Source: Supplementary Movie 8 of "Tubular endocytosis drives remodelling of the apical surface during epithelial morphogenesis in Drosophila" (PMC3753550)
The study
The authors film living early Drosophila embryos during cellularization, when a syncytium of about 6,000 nuclei is divided into separate cells by plasma membrane growing inwards between the nuclei. They ask how the cell surface is reshaped at this stage and whether uptake of membrane and fluid (endocytosis) plays a part.

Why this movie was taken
It shows a wild-type embryo, the control for a matching movie of an embryo in which the protein Rabankyrin-5 is knocked down by RNAi. The embryo expresses sec::GFP (white), EGFP carrying a secretion signal peptide. It is released from the cells and fills the extracellular space and perivitelline fluid, so it serves as a soluble tracer for uptake. Single panel: side (sagittal) view of the embryo, two-photon microscopy, each frame a 5 µm z-projection. 67 frames; the printed clock runs from 0 to 541 s, so about 8 s per frame. Scale bar 5 µm.

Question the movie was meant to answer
In a wild-type embryo, is the secreted GFP taken into the cells, and if so, in structures of what shape, where do they appear, and do they move?

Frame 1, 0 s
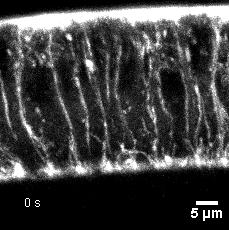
Cellularization is enclosing each nucleus of this syncytial embryo in plasma membrane. Furrows grow inward between neighbouring nuclei from a folded, villous apical surface, fed by that membrane reserve and by exocytosis. Endocytosis can remove surface at the same time, and Rabankyrin-5, a Rab5 effector, is intact here. Because the cells secrete sec::GFP, any membrane that pinches inward from the surface should carry some of the fluid with it. The movie therefore asks whether such carriers form, where, in what shape, and whether they move.

The furrows are already deep: tracer-filled clefts run from the perivitelline fluid between columnar cells about 30 µm tall, so cellularization is late or nearly complete. The tracer pools at the cleft bases, roughly one bright focus per boundary, as expected for furrow canals, the widened furrow tips. A fainter band links them above the unlabelled yolk. Dark elongated areas within the cells are probably nuclei, which exclude the tracer.

The apical cytoplasm already holds bright puncta and short rods, some perhaps continuous with the surface. They could be endocytic, but the cells also make this GFP, so ER, Golgi or outbound vesicles could look similar, and the 5 µm projection can overlay clefts on cytoplasm. One frame cannot show direction; following where they arise and travel will help.

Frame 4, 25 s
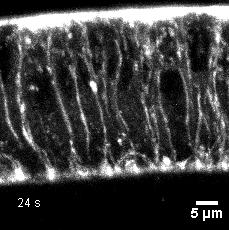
Tracer-filled carriers are travelling through the cells far faster than the furrows advance: the basal foci sink only about 0.8 µm while the outer edge of the perivitelline fluid stays put, so the carriers' motion is transport rather than furrow growth. The clearest is a large, elongated body, which advances steadily toward the yolk along one cell boundary, about 5 µm in 24 s (roughly 0.2 µm/s). A group of puncta and short rods also seems to leave the apical cytoplasm of a neighbouring cell and reach the level of its nucleus, though individual identities are less certain. Basal movement away from the surface fits endocytic uptake better than secretion. Motors walking on the microtubules that run along these nuclei probably drive it, but the large body could still be a fluid pocket sliding within the cleft itself.

Traffic is not all basal: near the cell base, a focus that joined an arched, tracer-lined membrane at 0 s becomes separate by 8 s, then moves about 2 µm apically after 16 s, against the sinking bases. This suggests scission, but projection could hide a tether.

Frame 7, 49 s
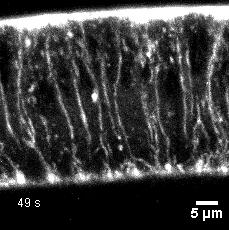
Transport through the cells is intermittent and runs in both directions, while the furrows keep advancing slowly: the basal foci sink about another 1 µm in 24 s. The large body travels about 2 µm further toward the yolk by 33 s, then slows and almost stops beside the nuclei, rounding up as it does. It now sits about 1 µm to one side of the cleft it seemed to follow, so it is more likely a carrier inside a cell than fluid in the cleft, though the projection leaves some doubt. Pausing would suit a motor-driven cargo that detaches or engages opposing motors.

Near the cell base, the small foci lose their apical drift and resolve into two. The upper holds its place while the lower moves slightly yolkward, so these are probably separate carriers.

Where puncta had reached nuclear level, that cell now shows a short rod, a faint ring and, deeper, a thin strand about 4 µm long, appearing from 41 s. The strand suggests tubular carriers, but it could instead have drifted into focus, and its origin at the surface was not seen.

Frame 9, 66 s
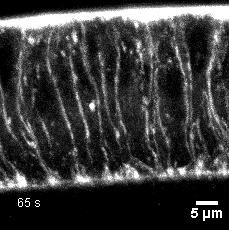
The cells keep moving internal tracer carriers while their furrows lengthen slowly, the bases sinking about 0.6 µm in 16 s. The large body's near-stop was a pause: it resumes its run toward the yolk, covering about 2 µm in 16 s, mostly in the first half, still several times faster than the bases. It also separates further from the neighbouring cleft, strengthening the reading that it is a carrier inside the cell, probably pulled along microtubules with interruptions.

The two foci near the cell base reverse and move apically by 57 s, the lower faster, closing the gap. By 66 s a single elongated body lies there. They may have fused, as early endosomes often do with Rab5 effectors present, but overlap in the projection would look the same.

The thin strand has persisted for about 25 s and now spans 6–7 µm, making brief focus drift less likely. Above it, the rod and ring have given way to further thin strands beside the nucleus. These are probably tubular carriers aligned with microtubules, though their link to the surface remains unseen.

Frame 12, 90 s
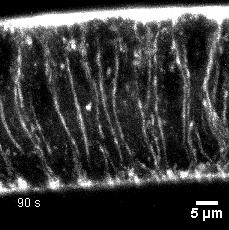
The cells' carriers move in short steps with long pauses, while the furrows creep on, the bases sinking nearly 1 µm in 24 s. The large body's yolkward run has stopped again: it jitters by about 1 µm in both directions at mid-nuclear level and makes almost no net progress. Opposing motors or transient tethering could hold it there. Closer to the surface, two puncta wait until about 82 s, then both step roughly 1.5–2 µm toward the yolk. In another cell, apical puncta cluster, briefly outline a ring, then look like two foci again, suggesting a vacuole-like endosome or merely overlapping vesicles.

The elongated body near the cell base fades after 74 s and cannot be followed, so its proposed fusion stays unconfirmed.

The thin strand now joins the strands above it into a line over 10 µm long, parallel to the clefts. That weakens my earlier tubule reading: the edge of a cleft entering the projected slice is now at least as plausible.

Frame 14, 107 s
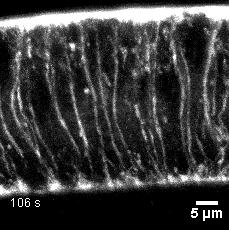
The cells now send a carrier back toward the surface. The large body, which had stalled at mid-nuclear level, reverses: it creeps about 1 µm apically by 98 s, then covers nearly 3 µm in the next 8 s (roughly 0.3 µm/s) while the adjacent cleft stays put and the cell bases sink the other way, by about 0.5 µm. So the stall probably reflected competing motors, with minus-end transport then winning, since microtubules in this blastoderm are known to carry their centrosomes apically and point their plus ends basally (PMC5511145). The body also becomes smaller and dimmer, either because it loses membrane and fluid or because it is leaving the projected slice.

In another cell, a round apical punctum gives way by 98 s to a rod about 4 µm long that extends yolkward and is still there at 106 s, with its deeper end brighter. A tubule drawn out along microtubules would look like this. It is better evidence for tubular carriers than the earlier deep strand, though its link to the surface remains unresolved.

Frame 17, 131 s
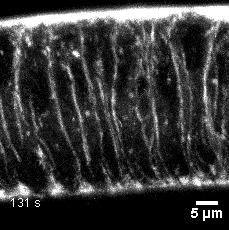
The cells' carriers resume yolkward travel, so the large body's return toward the surface was a brief excursion, not a lasting switch to minus-end transport. If I have followed it correctly where it overlaps a cleft at 115 s, it descends about 5 µm in 24 s, mostly between 115 and 123 s, then slows. This fits alternating motors, with kinesin-like, plus-end pulling now ahead. It stays small and dim, so lost content or a shift out of the projected slice both remain possible.

A bright apical body in the same region creeps steadily about 1.5 µm yolkward, twice the 0.8 µm by which the cell bases sink as the furrows lengthen. Elsewhere an apical rod shortens into a compact body, as a tubule would if it retracted or rounded up, though tilting could look the same.

Near one cell base, an irregular tracer-filled structure enlarges and changes outline without travelling. It could be a tubular-vesicular endosome or a fold of the adjacent cleft.

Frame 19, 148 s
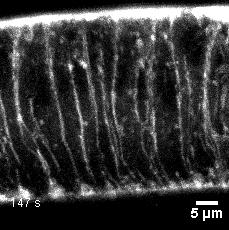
The cells again pull an apical carrier inward. The bright apical body that had been creeping yolkward moves about 0.7 µm by 139 s, then roughly 2 µm in the next 8 s (near 0.25 µm/s), and ends against a cleft, elongated along it. Slow and fast phases again suit a motor-driven carrier, probably an endosome on microtubules, though at the cleft the projection cannot show whether it remains inside the cell.

Beside it, a short rod brightens by 139 s, then shrinks to a compact focus. It caps a long tracer-filled line that looks more like a cleft edge. Other cells show clearer apical puncta by 148 s, and one shows a tracer outline looping down from the surface. That could be membrane folding inward to form a carrier, but no pinching-off is visible.

The irregular structure near one cell base narrows into a line continuous with the cleft, so I now favour a cleft fold over an endosome. The large body can no longer be identified confidently. Meanwhile the furrows lengthen, the bases sinking about 0.8 µm.

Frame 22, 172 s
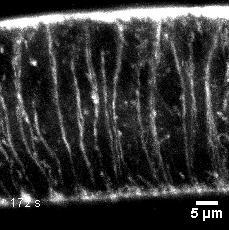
The cells now carry one large tracer-filled body on a sustained run toward the yolk. The apical body that had reached a cleft follows it about 8 µm in 24 s (roughly 0.3 µm/s), with no pause, slightly slower in the first 8 s, and stretches along the cleft as it reaches nuclear level. The bases sink only about 0.9 µm in this time, so furrow growth cannot carry it, and plus-end-directed motors on the longitudinal microtubules are a likely driver. Because it hugs the boundary throughout, fluid sliding within the cleft is not excluded.

Beneath one nucleus, a thin tracer-filled strand almost bridges two clefts at 156 s, becomes kinked or branched by 164 s, and is a short hook with a brighter tip by 172 s. This reshaping, transverse to the clefts, makes it a better candidate for a tubular endosome drawn from lateral membrane than the earlier longitudinal lines, though scission is not visible.

The neighbouring apical focus separates from its line, then fades. Elsewhere a bright apical body appears only at 172 s, probably by entering the slice.

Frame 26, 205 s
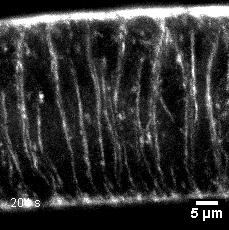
The cells now run two large tracer carriers toward the yolk at once, so sustained inward transport is not peculiar to one body. The cleft-hugging body covers about 15 µm in 33 s, fastest after 189 s (roughly 0.6 µm/s), and shrinks and dims as it reaches about 8 µm above the cell bases. It may be losing content or leaving the slice, and fluid sliding within the cleft remains possible.

The second, the apical body first seen at 172 s, travels about 8 µm at near 0.25 µm/s, slowing at the end. It crosses cytoplasm clear of visible clefts until it meets the top of a thin tracer line, which makes it stronger evidence for an intracellular endosome, probably carried by plus-end motors. The bases sink only about 1 µm meanwhile.

The hook beneath one nucleus is lost by 180 s, but a thin oblique strand now underlies that nucleus. It runs from the adjacent cleft and by 197 s spans about 10 µm, most of the cell's width, then looks shorter, as a flexible tubule might, though a neighbouring cell's edge is not excluded. On the other side of the cleft, an irregular tracer mesh becomes a bright body by 197 s, then paired foci joined to that cleft by a thin strand: a tubular endosome still attached to lateral membrane, or a cleft fold.

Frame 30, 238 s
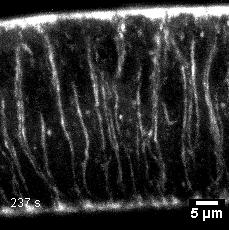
The cells' second large carrier continues its run toward the yolk and now looks clearly intracellular. It descends about 8 µm in 33 s (about 7 µm after allowing for basal movement of the surrounding tissue), averaging 0.2–0.25 µm/s with a slower step around 221–230 s. It passes alongside the tracer line it had met, looks ring-like at 221 s, and ends rounded, about 1.5 µm from that line. A fluid-filled endosome pulled along microtubules fits better than fluid sliding in a cleft. The cleft-hugging body, by contrast, has ended its run: a dim, spreading focus stays where it stopped while the bases sink away from it. A punctum in a nearby cell also makes almost no net progress, so transport depends on the individual carrier.

The oblique strand beneath the nucleus shortens to about 5 µm by 213 s, reaches across about 9 µm at 221 s, curls by 230 s, and becomes a hook apparently separate from the cleft by 238 s. Such changes within 8 s make it the best candidate yet for a tubular endosome at lateral membrane, though the projection could hide a tether. A second arched strand appears near the apical end of a different cleft and persists. The paired foci become a branched tracer structure still joined to its cleft.

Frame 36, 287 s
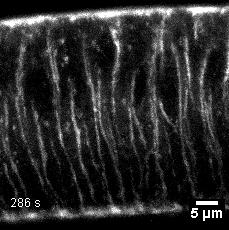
The cells show no long inward run of carriers in this interval. The second large carrier stays at its stopping point until 246 s, then dims, and can be followed only faintly to about 270 s, while an apical punctum holds position from 246 to 262 s. Transport therefore still looks episodic.

Beneath one nucleus, the hook straightens into a rod about 5 µm long by 246 s, shrinks to a faint arc by 262 s, then reappears as a lengthening strand. Its upper end meets one cleft at 279 s, and by 287 s it spans about 8 µm and its lower end reaches the opposite cleft. Since it never travels away, an anchored tubule or a cleft fold beneath the nucleus is more likely than a carrier that is leaving.

Above the same nucleus, a strand hanging from the apical cleft ends in a bright bulb at 254–262 s, then loses it. This could be a membrane tubule swelling at its tip, but no scission is visible.

The cell bases sink about 1.4 µm while the apical surface rises about 0.5 µm and the outer edge of the perivitelline fluid stays fixed. The cells are therefore lengthening, at about 2 µm/min, rather than drifting as a sheet.

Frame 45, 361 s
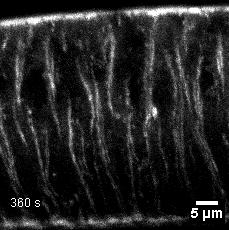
The cell now converts its tubular structure beneath one nucleus into a compact, tracer-filled carrier. The strand that reached a cleft at 287 s kinks at 295 s, becomes a shorter, thicker, brighter rod by 311 s, and within the next 8 s collapses into a rounded body of about 1.5 µm, more than 2 µm from the cleft its upper end had joined. The tracer there is nearly unchanged in total between 311 and 320 s although its peak brightens by almost half, as expected if one tubule rounds up around its fluid. This favours an endocytic tubule over a static cleft fold. The break itself is not seen, and a thin line running yolkward from the body could be a tether or a cleft edge.

The carrier then makes no yolkward run. It shifts sideways by roughly 1–1.5 µm relative to the tissue, toward the cleft its strand had left, rises nearly 3 µm along it by 352 s, mostly sinks back, and abuts it at 361 s.

A neighbouring cleft acquires a hooked lower end, possibly another tubule. Cell bases lie about 2 µm deeper while the surface holds, so the cells are still lengthening.

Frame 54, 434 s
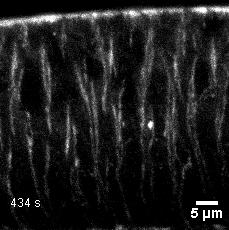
The cell's compact carrier loses its shape and a bright compact body re-forms in the same place, so the tracer structure beneath this nucleus stays dynamic rather than maturing steadily. Up to 377 s the body shifts about 1.5 µm apically and spreads along the cleft; by 385–393 s only a dim, diffuse patch remains there. At 402 s, within about 8 s, tracer is again a bright spot against the cleft. By 410–418 s this body moves yolkward with a short tail back to the cleft, and by 426 s it is about 2 µm clear of that cleft, though beside a fainter line. The cell may have reconnected this carrier to lateral membrane and then budded it again, or the first may have left the slice and a second arisen; identity is not continuous. Re-formation with a tail supports uptake from lateral membrane, without proving scission.

The re-formed body covers about 3.5 µm in 16 s from 402 to 418 s (near 0.2 µm/s), pauses, then rises about 1 µm by 434 s. That is the speed of the earlier yolkward carriers and well above the rate at which the bases were sinking before they passed out of view near 400 s.

The neighbouring cleft's hook disappears by 410 s without yielding a visible carrier.

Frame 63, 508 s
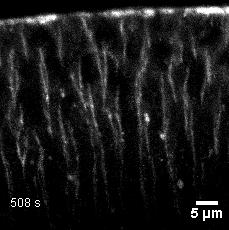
The cells keep moving internal carriers in both directions. The re-formed body creeps about 1.5 µm toward the surface by 459 s, slips back nearly 1 µm, then runs apically about 4 µm in 16 s (0.2–0.3 µm/s, fastest from 467 to 475 s), before descending about 3 µm by 508 s. It stays compact and just off the cleft while its neighbouring boundary keeps its place, so it behaves like an intracellular endosome under opposing motors, not fluid moving with the cleft. It shrinks on the way up and ends elongated, which could reflect content loss, deformation or a changed position in the slice. In another cell, a small punctum seen from 484 s travels about 4 µm yolkward in 24 s between clefts.

In the basal part of one cell, the hooked strand present at 434 s becomes a compact cluster by 443 s, looks ring-like at 467 s, dims at 475 s, and by 508 s is a rounded body about 3.5 µm deeper. If this is one structure, tubule-to-body conversion is not confined to one cell. Elsewhere a bulb at the lower end of a thin line sinks about 3 µm by 475 s, either a tubule with a swollen tip or the end of a cleft. A cleft-attached focus also brightens from about 484 s, without visible detachment.

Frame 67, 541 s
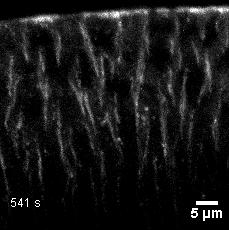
The cell's large carrier gives way to several small ones, so fluid gathered into one body apparently does not stay there. The body holds position until 516 s, elongated and perhaps two-lobed. By 525 s only a smaller, dimmer punctum lies there, nearly 3 µm closer to the surface, and from 533 s fainter puncta sit just below it. Endosome fission would look like this, but the body may instead have left the slice.

Deep in one cell, the rounded body descends almost 3 µm in 16 s, shrinking, then is lost. The cleft-attached focus slips about 2 µm yolkward by 533 s and dims, with a second spot just below it, but it stays on the line of the cleft. It may be fluid or membrane moving along the boundary, and no detachment is seen. The arched apical strand also stays attached.

Taken together, this wild-type embryo shows mobile tracer-filled puncta, large bodies and probable tubules, in apical cytoplasm and beside lateral clefts. Their movement is intermittent, bidirectional and mainly yolkward in its longest runs. Endocytosis is the best reading, although scission was never resolved and the cells make the tracer themselves.

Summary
The embryo divides its syncytium by growing furrows between nuclei, while apparent endocytic carriers take tracer-filled fluid and probably surface membrane inward. Carriers move intermittently in both directions: one large body descends, stalls beside the nuclei by 90 s, then rises by 107 s. The longest yolkward runs come at 148–205 s (about 0.2–0.6 µm/s) and 172–238 s. Opposing motors on microtubules are probable drivers. Hooks and strands near lateral membrane appear from 156 s. An oblique strand beneath one nucleus, seen from 180 s, lengthens, shortens and curls, then collapses into a compact body between 311 and 320 s. That body fades by 385–393 s, re-forms at 402 s, moves down and up, and is replaced by small puncta at 541 s.

The furrows lengthen throughout. Cell bases sink steadily at about 2 µm/min, from about 34 to 45 µm below the surface between 0 and 287 s and to about 48 µm by 377 s, then pass out of view near 400 s. The surface rises only 1–2 µm. At about 0.03 µm/s, this is roughly tenfold too slow to explain the carriers' fast runs.

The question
The movie answers partly. Movement is clear: carriers well away from clefts travel, pause and reverse (25–131 s and 180–238 s). Their shapes are puncta, short rods, bodies of 1–2 µm and, less securely, thin hooked or straight tubules 4–10 µm long (156–311 s). They appear in apical cytoplasm, from 0 s, and beside lateral clefts down to below the nuclei. Uptake from outside is the best reading, supported by inward runs and by a strand that rounded into a body without losing tracer. It is not proven: scission was never resolved, the 5 µm projection can hide connections, and the cells synthesize the tracer. The Rabankyrin-5 comparison lies outside this movie.

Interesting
First, carriers reverse direction (90–131 s, 402–508 s), including apical runs near 0.3 µm/s. Microtubules here point plus ends basally (PMC5511145), and lipid droplets in these embryos move in both directions with plus- and minus-end motors (PMC2582182), so kinesin and dynein may compete on one endosome. I am confident of the reversals, not the motors. Acute dynein inhibition or microtubule depolymerization, with carrier tracking, would test this.

Second, a strand beneath one nucleus collapses into a body, which fades and re-forms in nearly the same place (311–402 s). This could mark a lateral endocytic site, or repeated fusion with lateral membrane. Confidence is moderate for the collapse and low for the re-formation. Fast thin-slice imaging with a membrane marker, plus dye injected into the perivitelline space, would separate uptake from secretion and cleft folds.

Third, the apical domes flatten and the perivitelline tracer layer thins as cells lengthen, from about 3.7 to 1.6 µm by 344 s. Its outer edge barely moves, and its width then stays nearly constant while the signal keeps dimming, so most of the thinning is probably real rather than bleaching. Surface membrane may be redistributed into lateral membrane or internalized. Measuring apical area and cell height with a membrane marker, with and without acute dynamin (*shibire*) block, would test the link.

